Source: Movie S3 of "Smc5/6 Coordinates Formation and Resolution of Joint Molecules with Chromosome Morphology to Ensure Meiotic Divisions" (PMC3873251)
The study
The authors deplete subunits of Smc5/6, a ring-like SMC protein complex related to cohesin and condensin, during meiosis in budding yeast (SK1 strains), and test what the complex does in recombination and chromosome segregation.

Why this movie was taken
It is one of a set of live recordings comparing wild type with cells depleted of Smc5 or of Nse4, another subunit. This one shows the smc5 strain (Y3627), in which SMC5 is driven by the CLB2 promoter, which is strongly repressed in meiosis. Magenta is H2B-mCherry (histone, marks the DNA); green is Tub1-GFP (tubulin, marks the spindle). Colours are pseudocolours, here on a white background, in a single panel. Cells spent 6-8 h in sporulation medium before imaging at 30°C. Frames are maximum projections of 6-7 planes 1 µm apart. The general protocol was every 5 min for 90 min, then every 20 min for 80 min, then every 45 min for 90 min; many video frames are repeats. No clock or scale bar is visible in the first and last frames.

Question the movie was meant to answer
How do the DNA and the spindle behave over time during meiosis when Smc5 is depleted?

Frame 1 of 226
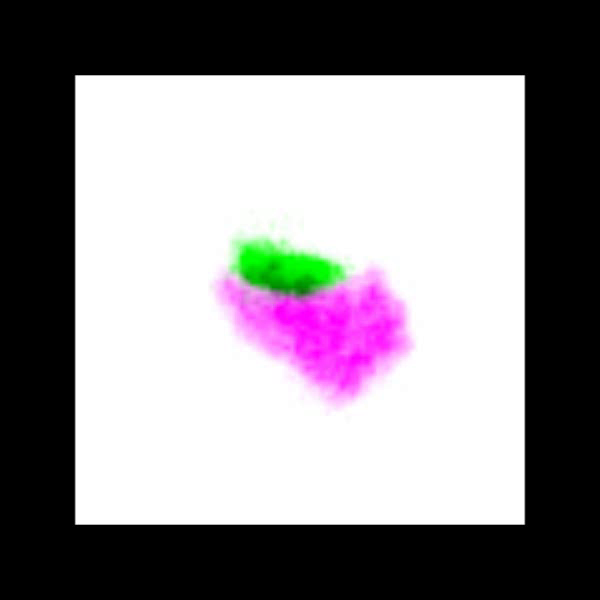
The subject is one yeast nucleus in meiosis, with H2B-mCherry marking the chromatin and Tub1-GFP the spindle. Budding yeast keeps its nuclear envelope through both divisions, so the spindle assembles inside the nucleus between spindle pole bodies set in the envelope. Normally, crossovers together with cohesin hold homologs paired until they attach to opposite poles. Separase then cuts cohesin on the chromosome arms, the anaphase I spindle elongates, and two DNA masses part. Meiosis II repeats this on two spindles to give four. Segregation also requires that recombination intermediates joining the DNA molecules be resolved, a job in which Smc5/6 is implicated. Here meiotic repression of SMC5 tests whether the chromosomes can still separate when the spindle pulls.

At this point the nucleus has not divided. Its chromatin forms a single broad, uneven mass, while tubulin is concentrated in one short, thick bar along one edge, overlapping it only partly. This is most likely a short bipolar spindle before anaphase I, in prometaphase or metaphase I. Its place at the edge would fit recently separated pole bodies in the envelope, though projection flattens depth and the poles are not resolved. Nothing yet reveals a segregation defect; the test comes when the spindle elongates.

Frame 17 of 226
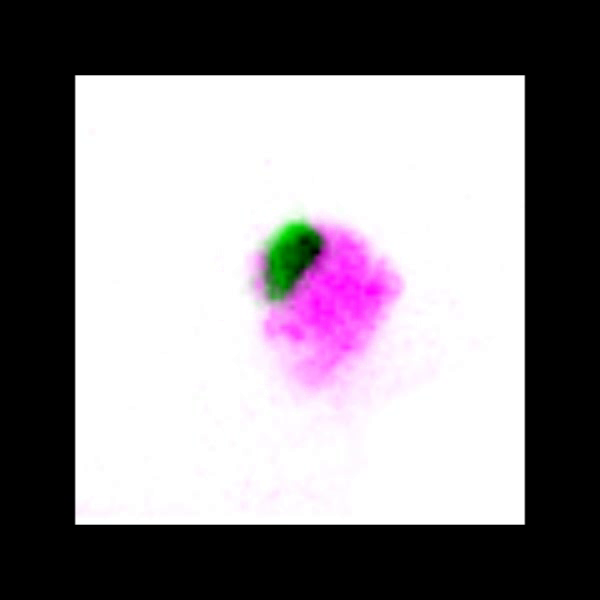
The spindle has reoriented without elongating, so the nucleus still appears to be before anaphase I. The Tub1-GFP bar now lies at a steep angle to its earlier axis and looks about a fifth shorter and stubbier. It also overlaps the H2B-mCherry chromatin more. True shortening is possible, but a rigid spindle tilting in depth would look the same in projection, and poles that have barely separated cannot be excluded.

The chromatin has changed from a broad, angular outline to a rounder one, still undivided. It covers almost the same area as before, so it has changed shape or orientation without visibly compacting. Turning of the whole nucleus could explain both changes. Forces on the pole bodies from cytoplasmic microtubules, or on the envelope from the cytoskeleton, might drive this, though neither is resolved here.

Pre-anaphase spindles commonly pivot like this, and the wild-type cell filmed in the same study also turns its short spindle between images, so the movement is not evidence of a Smc5 defect. The chromosomes have not yet been put to the test of separation.

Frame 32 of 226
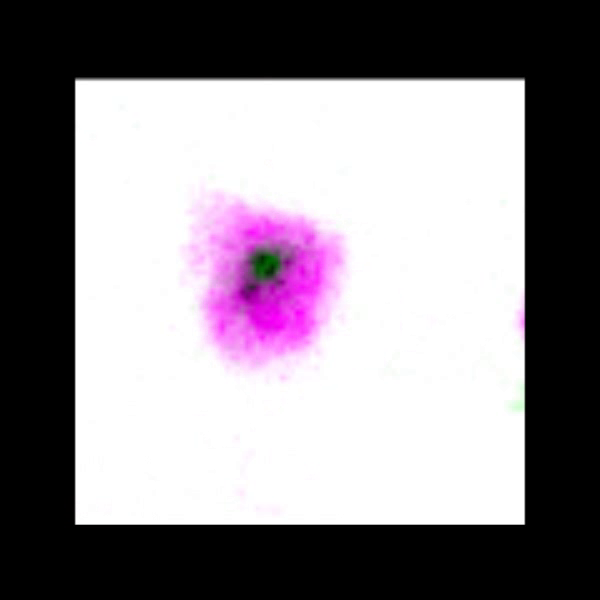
The nucleus still has not entered anaphase I: the H2B-mCherry chromatin remains one undivided mass, and the microtubules have not elongated into a spindle that could pull it apart. Tub1-GFP is weaker and gathered in a small round focus, surrounded by chromatin in projection, with a dimmer extension to one side.

A short spindle turned steeply in depth, with one end brighter or better focused, would look like this, continuing the earlier pivoting. The focus is narrower than the earlier bar was wide, however, so tilt alone may not explain it. Some microtubules may have been lost, or the spindle may have drawn in toward poles lying close together, with the extension being short microtubules radiating from them. The poles remain unresolved, so the earlier call of a bipolar spindle is now less secure.

The chromatin has changed outline again but covers nearly the same area, with a faint fringe at one corner. The nucleus is therefore still turning or being deformed, with no sign yet of lasting compaction. Nothing here separates Smc5-depleted from normal behaviour.

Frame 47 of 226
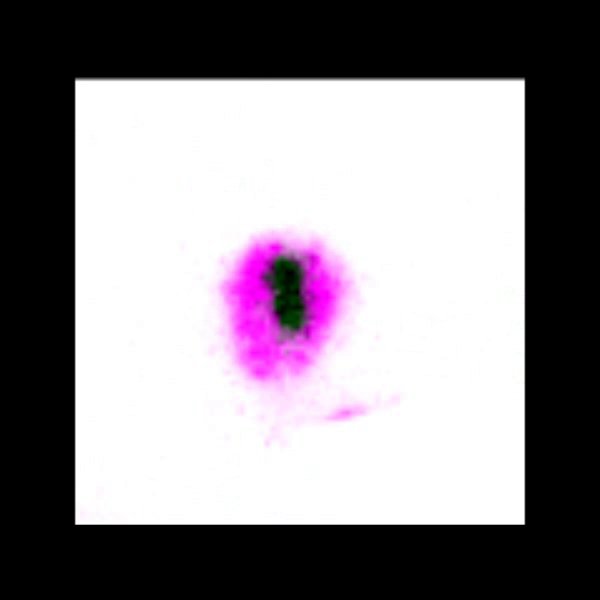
The nucleus now holds a short spindle that looks bipolar, most likely at prometaphase or metaphase I, and anaphase has not begun. Tub1-GFP again forms a thick bar, slightly fuller at its two ends, as expected where microtubules concentrate near opposite poles, although the pole bodies themselves are unmarked. The bar is about as wide as the earlier focus, so tilt alone explains that focus better than my last note allowed. Renewed microtubule assembly remains possible, since the tubulin signal is also stronger.

The H2B-mCherry chromatin has become more compact and lies along both sides of the spindle, overlapping it, instead of gathering at its ends. Chromosomes still joined and attached to a short spindle would give this arrangement; the flanking masses are not separated sets. Smc5 depletion has therefore not prevented a spindle from forming here, but the chromosomes have not yet been pulled apart. The faint H2B-mCherry streak outside the nucleus is unidentified and has no visible link to the spindle.

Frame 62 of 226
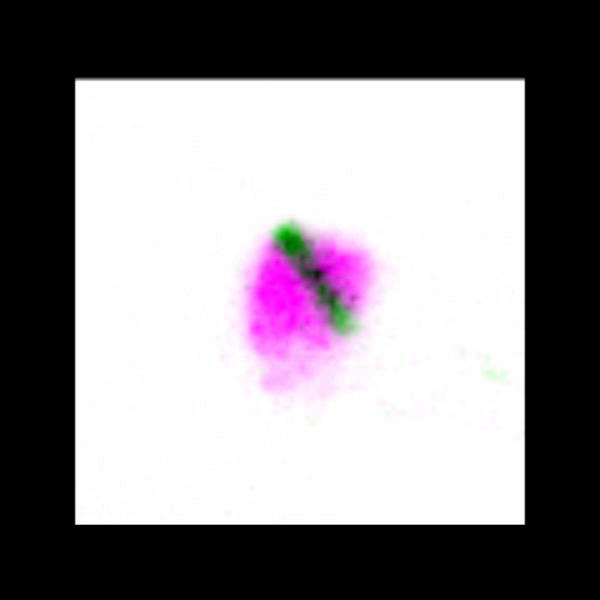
The spindle has lengthened and thinned, probably as the nucleus nears or enters anaphase I, but the chromosomes have not followed the poles. Tub1-GFP now forms a straight, narrow rod roughly one and a half times its earlier length, thicker at both ends. This firmly supports a bipolar spindle, with microtubules concentrated near the poles and fewer spanning the middle. Less tilt could explain some of the added length. The thinning suggests real remodelling, probably motors sliding apart antiparallel microtubules from opposite poles.

The H2B-mCherry chromatin still flanks the rod, overlapping mainly its middle, while the ends lie at or beyond the chromatin's edge with little DNA on them. In a normal anaphase I, DNA would gather toward both ends. Either cohesin still holds the homologs together, in a late metaphase I spindle, or cohesin has been cut and unresolved DNA links are resisting. This frame cannot distinguish these; further elongation without division would favour persistent linkage.

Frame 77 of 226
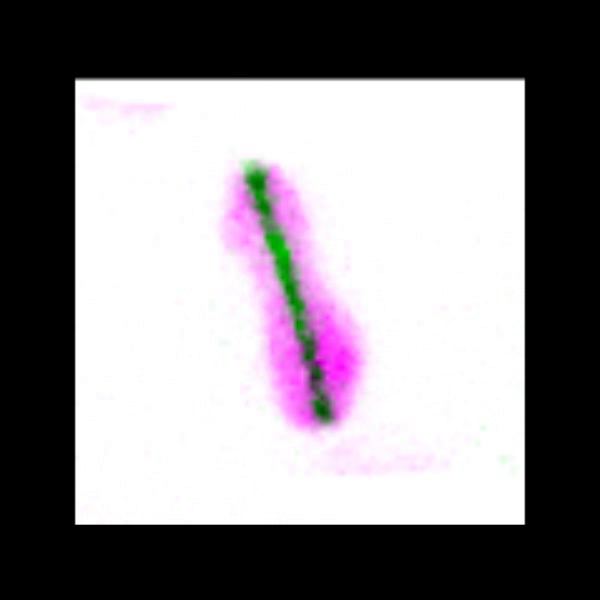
The nucleus has entered anaphase I: the spindle has elongated to about twice its previous length, and the chromatin has been drawn out along it without dividing. Growth on this scale is unlikely to be tilt alone and implies that the links holding homologs together have largely yielded. Cohesin is not labelled here. In companion recordings from this study, the cohesin subunit Rec8 is still present between separating poles in both a wild-type and a Smc5-depleted cell before it fades, so some may remain on trailing arms. Motors probably slide antiparallel microtubules apart. The strong tubulin stretch near mid-spindle may be their overlap zone.

H2B-mCherry now reaches both poles, so some chromosomes have probably followed them. But it also runs unbroken between them, with about three quarters of the signal on one side of the narrowest point. Persistent DNA links, as expected if Smc5 depletion leaves recombination intermediates unresolved, would give this picture. So would normal chromosomes caught in transit, residual arm cohesin, or unbound histone in the elongating nucleus. Stretched chromatin would also explain the weaker signal. One image cannot choose between these; whether the chromatin later parts will help.

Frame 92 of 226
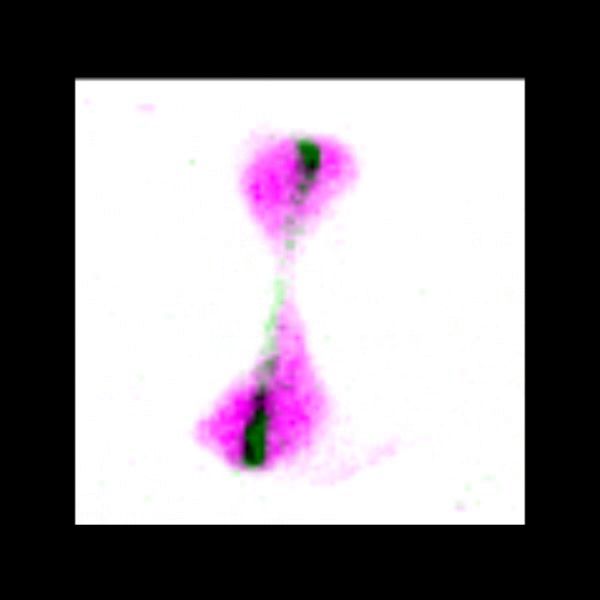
The nucleus has reached late anaphase I: most chromatin has moved to opposite poles. The poles have moved apart by roughly another quarter of the spindle's length, and H2B-mCherry now fills two large masses that share the signal about 60 to 40. Much of the broad bridge at frame 77 was therefore chromatin in transit.

Both masses still taper toward each other, one with a long tail beside the spindle, and a very faint H2B-mCherry strand crosses the neck. Unresolved recombination intermediates could hold back trailing arms this way. However, the wild-type cell from the same study also has tapering masses joined by a faint neck at this stage, so these features alone do not mark a Smc5 defect. Late-moving arms or free histone in the narrowed, probably still continuous nucleus would look similar.

Tub1-GFP has faded to a thin, slightly bent thread in the middle and thickened near the poles. The midzone probably has few microtubules left, as a spindle does late in anaphase or when starting to disassemble. The spindle is thus finishing although a thin connection may still join the masses.

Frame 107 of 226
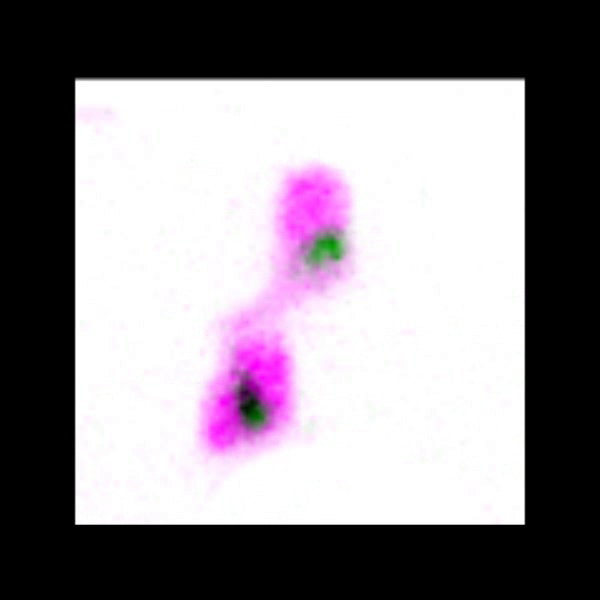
The nucleus has left anaphase I. Its long spindle has come apart: no Tub1-GFP thread spans the neck, and each chromatin mass keeps only a short patch of tubulin. These patches may be remnants of the old half-spindles or young meiosis II spindles forming between duplicated pole bodies. One is a short bar and the other a bent patch, which allows either, since individual poles are not resolved.

Without the spindle holding them apart, the masses have drawn about a quarter closer, and one tubulin patch now sits on the side facing the sister mass, so that pole has probably swung or slid inward. Tilt could add to the shortening.

H2B-mCherry still joins the masses, in a neck wider and stronger than the earlier faint strand, reaching about a fifth of the signal across the densest part. The wild-type cell in the same study also keeps a thin neck and draws its masses slightly together after its first spindle, as a shared nuclear envelope would allow, so neither feature is itself abnormal. The broader neck here could be relaxed chromatin or free histone, or DNA links recoiling after Smc5 depletion; a single pair of cells cannot decide. A connection of some kind outlasts the first spindle.

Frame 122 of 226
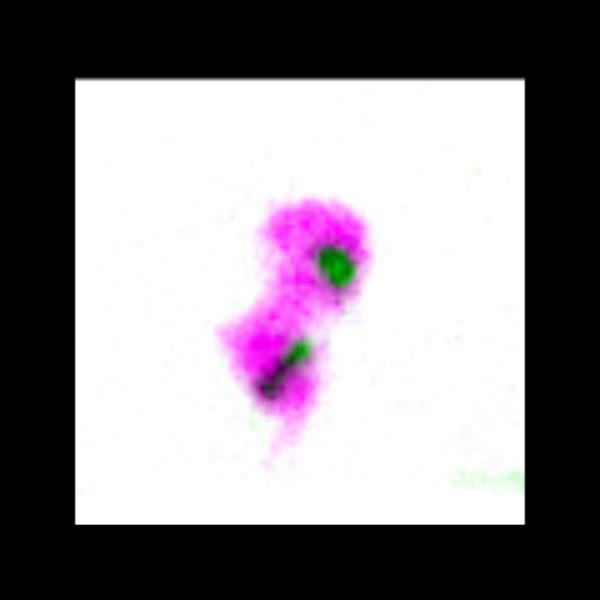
The nucleus has probably entered meiosis II, with a new spindle assembling in each half although the chromatin remains joined. Tub1-GFP in one mass is now a straight bar, fuller at both ends and lying at a new angle, with H2B-mCherry on both sides. This resembles a short bipolar spindle before anaphase II. In the other mass, tubulin has become a stronger, compact oval, either a short spindle or one tilted toward the viewer. Stronger, reorganised signal makes these new spindles, so leftover half-spindles are now an unlikely reading of the earlier patches.

The two masses have drawn still closer, to about half their late anaphase I distance, and the neck is broader and richer in H2B-mCherry. The wild-type cell also brings its halves together while its second spindles form, so relaxation of a shared nuclear envelope, with overlap in projection, may account for much of this. Unresolved recombination intermediates could add a pull after Smc5 depletion. Joined halves do not block new spindles in either cell. The faint H2B-mCherry tail on the far side of one mass is unexplained; no spindle is pulling along it.

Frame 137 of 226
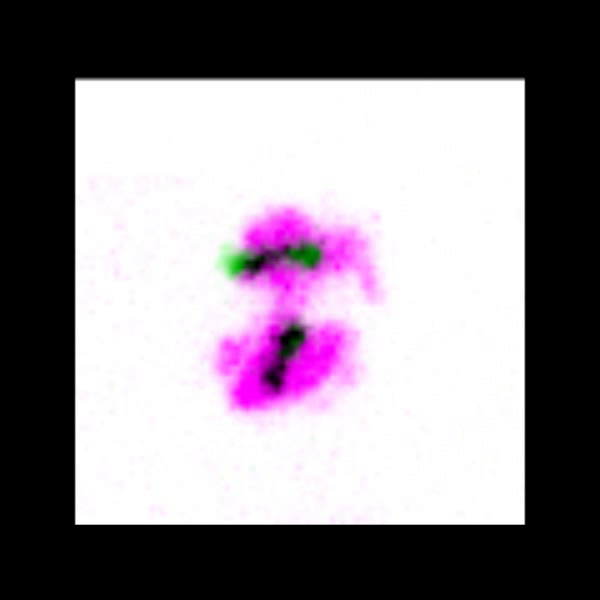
The nucleus is now clearly in meiosis II, with a short bipolar spindle in each half, probably at metaphase II. The earlier tubulin oval has become a bar with two fuller ends, so it was a spindle seen nearly end-on or one whose poles have since separated. The other spindle has turned without lengthening. H2B-mCherry lies along both sides of each spindle, as expected if sister chromatids are still held by centromeric cohesin, which is not labelled. One pole of the former oval already extends past the chromatin, as poles of short meiosis II spindles also do in the wild-type cell.

The neck still joins the halves but is slightly narrower and fainter, although they have not moved apart. Part of its earlier breadth was therefore probably overlap or relaxed nuclear contents. A thin persistent DNA link remains possible, as does histone in a shared nucleus.

The earlier tail has gone, while a faint one now curves from the other mass. No spindle lies along it, so it may be a nuclear protrusion or stray chromatin. Anaphase II will test whether Smc5-depleted sisters can separate.

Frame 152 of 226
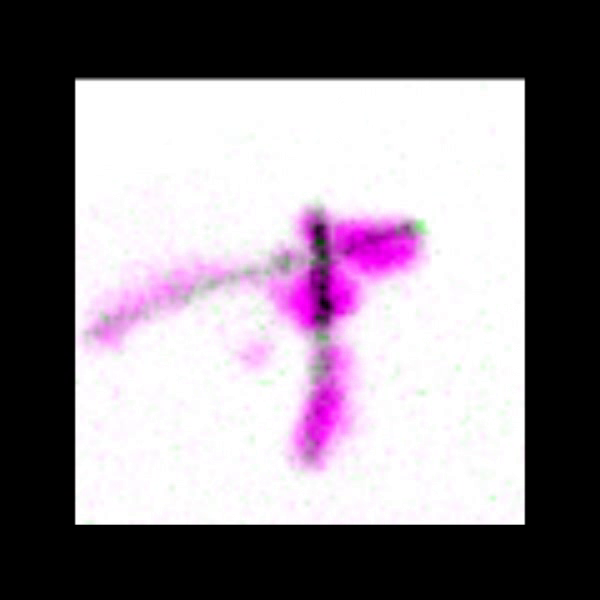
The nucleus has gone through anaphase II onset: both spindles have elongated about three- to fourfold and now cross in projection. Separase has presumably cut the remaining centromeric cohesin, letting motors drive the poles apart, but the H2B-mCherry chromatin has not gathered cleanly into four masses at those poles.

One spindle carries its largest mass well inside one pole, with a little chromatin at that pole and a long stretch toward the other. The mass lies just beside the crossing, so some of it could belong to the other spindle. Chromatin caught in transit would look like this: in the wild-type cell of the same study, much of the chromatin also sits between the poles while the second spindles elongate. DNA links resisting separation after Smc5 depletion remain possible. The second spindle has abundant chromatin near one pole and only a faint, drawn-out band toward the other. Segregation may therefore be unequal, but Tub1-GFP fades along the same arm, so depth or focus could exaggerate this.

A faint H2B-mCherry spot lies off both spindles, possibly a chromatin fragment. The former neck between the halves can no longer be traced beneath the crossing.

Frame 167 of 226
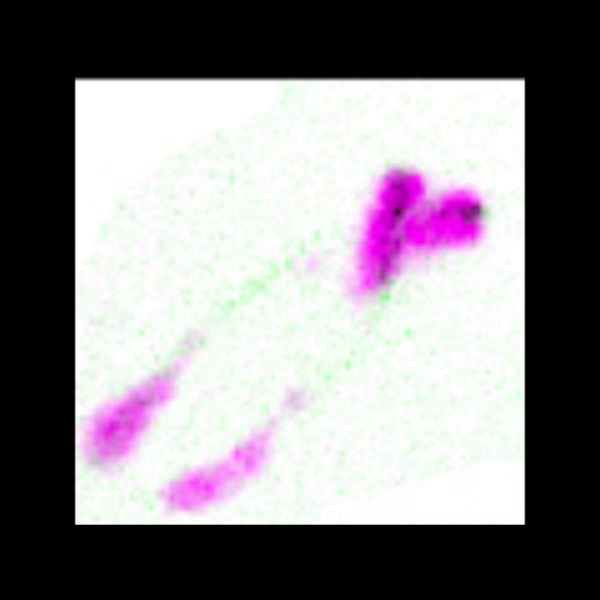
The nucleus has reached late anaphase II: the chromatin now lies in four main masses, paired at opposite ends of the cell, and the spindles are coming apart. Both spindles have swung out of their crossing into roughly parallel paths. Tub1-GFP fades to faint, broken streaks between the pairs, with patches remaining in the stronger masses. A tubulin haze now fills the cytoplasm, as expected if microtubules are releasing subunits, though display scaling could exaggerate it.

Much of the lagging chromatin at frame 152 was therefore in transit, so Smc5 depletion has not stopped the bulk from moving poleward. Both weaker masses trail thin H2B-mCherry tails toward the opposite pair, with faint spots along the spindle paths. The wild-type cell shows similar drawn-out masses, tails and stray patches at this stage, so they may be no more than chromatin and histone in narrowing nuclear necks. Unresolved DNA joints could also hold back chromosome arms this way, but no continuous bridge is visible. The stronger pair may hold more DNA, although depth could affect brightness; these two masses touch in projection.

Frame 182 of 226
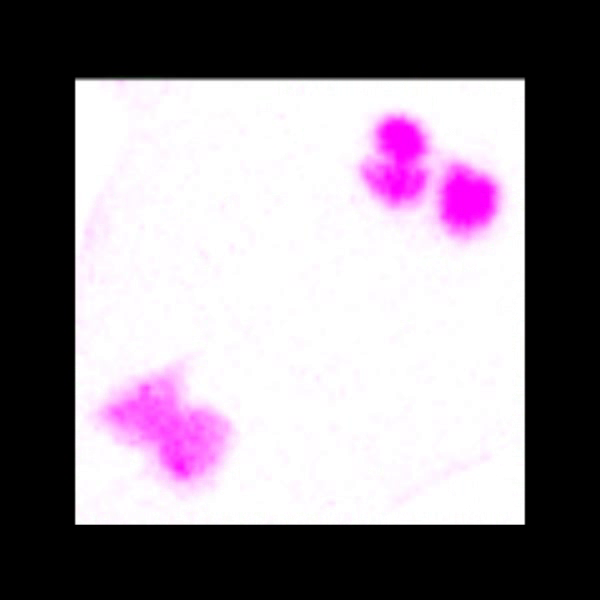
The cell has probably finished meiosis II, with its chromatin collapsing from drawn-out anaphase shapes into compact nuclei. The H2B-mCherry tails have mostly drawn in, leaving one short tip, and no visible bridge spans the cell, so the tails did not become a lasting connection between the spindle ends. Spindle loss and nuclear closure would allow this recoil. Tub1-GFP is absent, but so is its cytoplasmic haze, so a change in acquisition or display cannot be separated from true spindle disassembly.

The products are not four neat, equal nuclei. In the stronger pair, the long mass now has two lobes, a dense round one and a looser one, beside a separate, larger mass. Chromatin left behind in a split-off nuclear lobe could give this, as unresolved joints after Smc5 depletion might produce, but a folded nucleus seen in projection could too. The weaker pair has broadened and now touches. Its members came from different spindles, so overlap is likelier than failed sister separation.

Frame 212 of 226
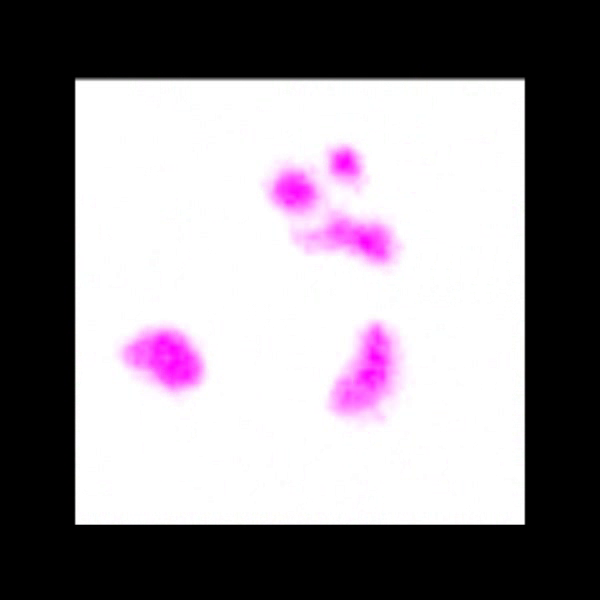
Meiosis has ended in an abnormal product: the chromatin lies in five separate bodies where two divisions should leave four nuclei, as the wild-type cell in the same study does. The end that held a two-lobed mass beside a larger one now contains three: a round body, a smaller one about half its area, and an elongated body with a faint tail. The five were already apart in the image before this one, so the extra body is no passing overlap. A split-off lobe is now likelier than a folded nucleus, although bodies cannot be traced with certainty across such sparse sampling. Chromosomes held back by unresolved joints after Smc5 depletion could be pinched into an extra fragment. But yeast normally also leaves a fifth, envelope-bound compartment outside the gametes, and in old mother cells it can carry histone [PMC6711709], so this body need not be a lost chromosome. No envelope marker shows which.

The two bodies at the other end have parted, supporting overlap rather than failed separation. They are now among the brightest, so their weaker signal before was not a reliable sign of less DNA. No Tub1-GFP spindle reappears, so these later movements probably reflect nuclear reshaping or repositioning, perhaps during spore packaging, rather than spindle pulling.

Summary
Homologs held by crossovers and cohesin are pulled apart in meiosis I, and sister chromatids in meiosis II, provided remaining DNA joints are resolved. Times are frame numbers, because the variable intervals and repeated frames prevent conversion to minutes; the file holds 15 distinct images.

One Smc5-depleted nucleus kept undivided chromatin while its short spindle pivoted (frames 1-47). The spindle lengthened before the chromatin followed (62), stretched it into an unbroken mass (77), then carried most to opposite poles, leaving tails and a faint strand (92). The spindle came apart and the still-joined masses drew together (107). Two new spindles formed (122-137) and elongated, with much chromatin still between the poles (152). Most chromatin reached four masses as the spindles came apart (167). These compacted (182) and ended as five bodies, one about half the area of its round neighbour (197-212). The wild-type cell of the same study also showed a faint neck, approaching halves, late-moving chromatin and tails, but ended in four compact round masses. The five-body outcome is therefore the clearest departure here. DNA joints, cohesin and the nuclear envelope were not labelled.

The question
The movie answers this partly. After Smc5 depletion, the spindle still assembled, elongated and disassembled in meiosis I, then two spindles did so in meiosis II (frames 47-167). The DNA was stretched along the first spindle (77), stayed joined after that spindle came apart (107-137) by a neck broader than in the wild-type cell, and, after most had moved poleward, ended in five bodies (197-212). This is a mild outcome: the other Smc5-depleted cell of the set stretched its chromatin in meiosis I, then collapsed it back into one mass and ended in joined clumps, and the Nse4-depleted cell ended with a single mass while its spindles still formed. In other work, meiotic depletion of Smc5 or Nse4 commonly leaves one DNA mass outside four empty spores [PMC3820751]. Spindle activity thus continues without clean chromatin separation. With so few cells and sparse sampling, the movies cannot show how common each outcome is, whether timing changed, or that DNA joints caused it; incomplete cohesin removal is another candidate.

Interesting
1. The second spindles formed while H2B-mCherry still joined the halves (frames 107-137). Wild type also did this across a thinner neck, so a connection alone is no sign of a bypassed arrest. The failed cells of the set make the better case: their spindles cycled on although the DNA had not divided, and smc6 mutants likewise do not halt the meiotic cell cycle [PMC3820751]. Timing many cells against wild type would reveal delays.

2. A small fifth body persisted at the end (197-212), on the side where the two-lobed mass lay (182) and where one spindle had carried chromatin well inside its pole (152). Trapped chromosomes might become a nuclear fragment; fragmented nuclei are also reported in smc6 mutants [PMC3120815]. It might instead be the discarded compartment that yeast forms in meiosis II, which can hold histone in aged cells [PMC6711709]. The body is clear, its origin speculative. Tagged centromeres, arms and envelope could trace it. Deleting spo11 tests for recombination joints: it relieved the division block in some smc5/6 strains [PMC3820751, PMC3873250] but not in others [PMC3120815], so joints left from replication may also matter.

3. The masses moved together after the first spindle came apart (92-122), roughly halving their distance. Wild type did so too, though less in the frames compared, so a relaxing shared envelope is a likely part of the cause and recoiling tethers a possible addition. Measuring recoil in many wild-type, smc5 and smc5 spo11 cells, or cutting the neck with a laser, would help.

